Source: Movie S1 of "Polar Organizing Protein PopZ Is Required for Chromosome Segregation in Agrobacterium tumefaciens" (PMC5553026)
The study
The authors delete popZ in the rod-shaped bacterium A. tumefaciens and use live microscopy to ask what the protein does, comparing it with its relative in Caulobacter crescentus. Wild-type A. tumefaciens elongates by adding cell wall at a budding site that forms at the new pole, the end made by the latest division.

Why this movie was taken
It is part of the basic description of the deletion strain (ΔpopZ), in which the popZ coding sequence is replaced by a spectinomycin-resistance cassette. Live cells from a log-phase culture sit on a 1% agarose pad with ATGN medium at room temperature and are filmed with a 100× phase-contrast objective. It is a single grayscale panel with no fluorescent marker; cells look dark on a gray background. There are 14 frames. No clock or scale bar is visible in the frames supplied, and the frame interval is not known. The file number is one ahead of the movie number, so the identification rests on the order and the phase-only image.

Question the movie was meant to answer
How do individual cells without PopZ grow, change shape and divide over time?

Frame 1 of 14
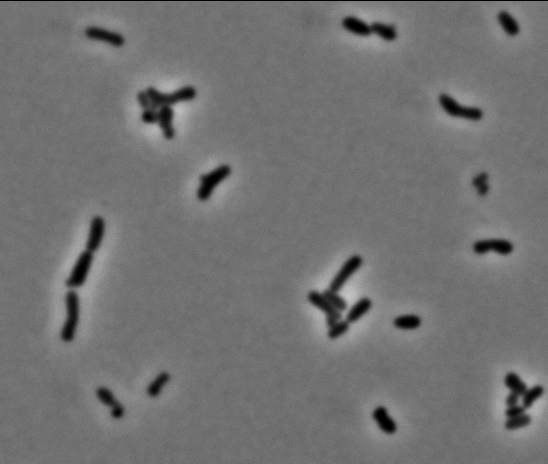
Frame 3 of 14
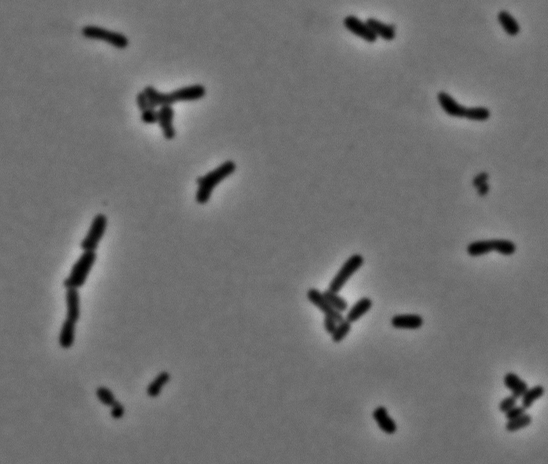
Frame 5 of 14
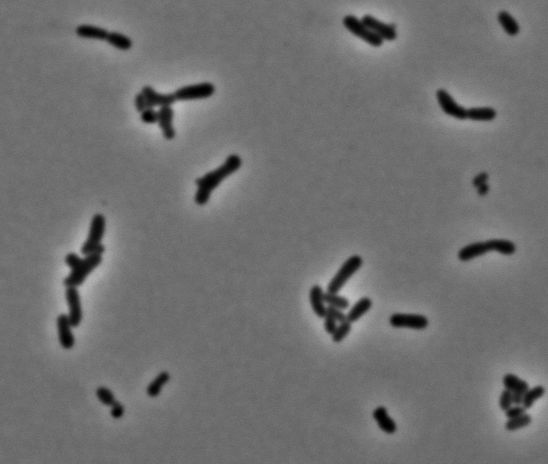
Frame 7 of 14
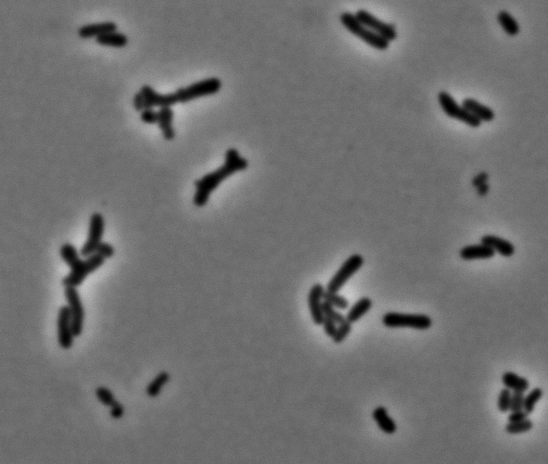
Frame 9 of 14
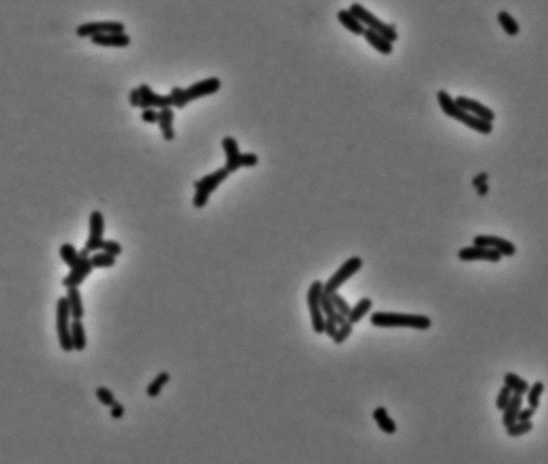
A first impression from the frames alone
Pole splitting clusters in lineages rather than striking poles at random. Seen: the chain's top two cells, which face each other across one joint, both misgrow around frames 4-5. The bump-bearing rod splits its pole at frames 6-7, grows new tips at the neck at frames 11-14 and gains a second flank bump. Several other lineages, including cells at the other end of the same chain, divide into rods with little or no branching. Inference: the tendency to split may be inherited, for example through a shared pole defect, an abnormal chromosome number or extra growth-zone material, rather than an equal risk at every new pole. The original bump could be the arrested remnant of an earlier split, so shape would record past failures. The sample is very small, and sisterhood in the chain is inferred from position.

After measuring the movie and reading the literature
Pole splitting recurs; inherited tendency not shown
Bacteria lacking the protein PopZ sometimes branch repeatedly within one family of cells, but smooth families branch too and sister cells often differ, so these films do not show that the tendency is inherited, and repeated branching within a family was already described in 2017.

The tests this claim needs most, blind pedigrees over many generations with growth-zone labels and genotyping, cannot be run on these movies. The two small ones that could be run do not support it.

Agrobacterium normally grows from one new pole after each division; without PopZ that pole can widen and fork. The first reader proposed that forking runs in families.

The main events are real. The bump rod's free tip widens from about 11 to 23 pixels over frames 3-7 and forks, while an ordinary rod's tips are about 13. In the chain, the upper cell's lower pole forks and its neighbour grows a limb at frames 3-5. That limb starts on the flank, a third to a half of the way along, so it is not a plain pole split.

Three parts of the description fail or shrink. The upper-left family, used as a non-branching comparison, becomes multi-armed. The bump rod's 'new tips at the neck' are one ordinary tip per daughter. The second flank bump exists but is small.

Clustering is not established. Both sisters misgrow in 1 of about 13 scorable pairs. Taken alone that gives P=0.038, but the pair suggested the idea, and at 6 splits in 26 poles chance yields such a pair half the time. Movies M5 and M7 add three discordant pairs; pooled P is 0.20-0.31. Cells misshapen at the start split later in 5 of 9 cases, smooth ones in 2 of 9 (P=0.34), or 3 of 9 if a late flank bump is counted (P=0.64). The plainest counterexample is a smooth bent cell in M7 whose line, after rod-like divisions, forks clearly at frames 16-18 beside a rod-shaped sister. A Y-shaped cell in M6 and a nub-bearing cell here keep making straight poles. Scoring was by eye and not blind.

Seen: the splits, bumps and counts. Untested: cause and inheritance. Frequent splitting at any pole suffices, given that a third of mutant cells are Y-shaped. Revertants are a live alternative, since another laboratory's deletion strain regained normal shape. Jamming cannot explain the free-tip fork.

The source paper reports pole splitting, its frequency and apparently this very cell; none of its six figures tests lineage correlation. Grangeon et al. already followed a family in which the Y daughter and the unbranched sibling both split again. Only the clustering statistic is not in print, and here it is inconclusive.

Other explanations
1) Inherited non-genetic tendency (pole defect, chromosome dose, excess growth-zone material), ~12%. For: bump rod splits; branched M5 DivJ top cell splits at f5-6; 5/9 v 2/9. Against: discordant sisters, straight-growing Y and nub cells. No movie opened labels the growth zone; M7 labels centromeres but I did not relate focus number to splitting.
2) Mixture with revertants, ~10%. For: a separately made popZ deletion strain reverted to wild-type growth and shape after 2-5 daily dilutions. Against: not reported in the source text read; a rod-looking M7 family still produced a fork. Genotype untested.
3) Jamming of facing poles, ~7%, for the chain pair only. For: shared joint inside a chain. Against as a general cause: the bump rod forks at a free tip and other joined sisters slide past each other.
4) Overlapping cells in the dark second chain cell, ~3%. Grey 0-11, but single free rods also saturate, so untested; the limb looks continuous.

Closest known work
Nearest: PMC5686542 (opened; Grangeon et al. 2017, mBio). Same: deletion strain followed through one family; the pole bifurcates, the cell divides, the Y daughter's new pole splits again, a derived Y cell's pole widens, and the unbranched sibling's pole also splits; after PopZ depletion new sibling poles 'often split'. Different: no test against chance, no inheritance claim; it reports reversion to normal shape. What is left as new: only an untested-in-print clustering statistic, which is negative to inconclusive here.
PMC8262873 (opened by passages): slight overexpression of growth pole ring protein leads to multiple poles (passage cut off); bears on the excess growth-zone idea; no lineage analysis in the passages seen.
PMC7822825 (abstract opening only): misplaced growth zone at the old pole in about a third of S. meliloti cells; inheritance of polarity, not splitting.
PodJ-loss branching (Anderson-Furgeson 2016): citation only, not opened.

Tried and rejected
Width profiles in a check missed the cells (tile header ignored); redone in a check. P=0.038 not relied on: post hoc pair, and splits outside scored pairs left out. An earlier count of 1 of 9 smooth starters splitting (P=0.13) was wrong: closer views show the M7 bent cell forking, now 2 of 9. Regroupings that would favour inheritance, 6/9 v 1/9 (P=0.05) and 6/9 v 0/9 (P=0.009) in a check, are contradicted by that fork. Darkness as a test for overlap failed. Bottom-right cluster, the late chain-top tangle, the crowded M5 PdhS1 chain and the M7 right panel were not scored. M3, M4, M8 not opened (PopZ+ strains).

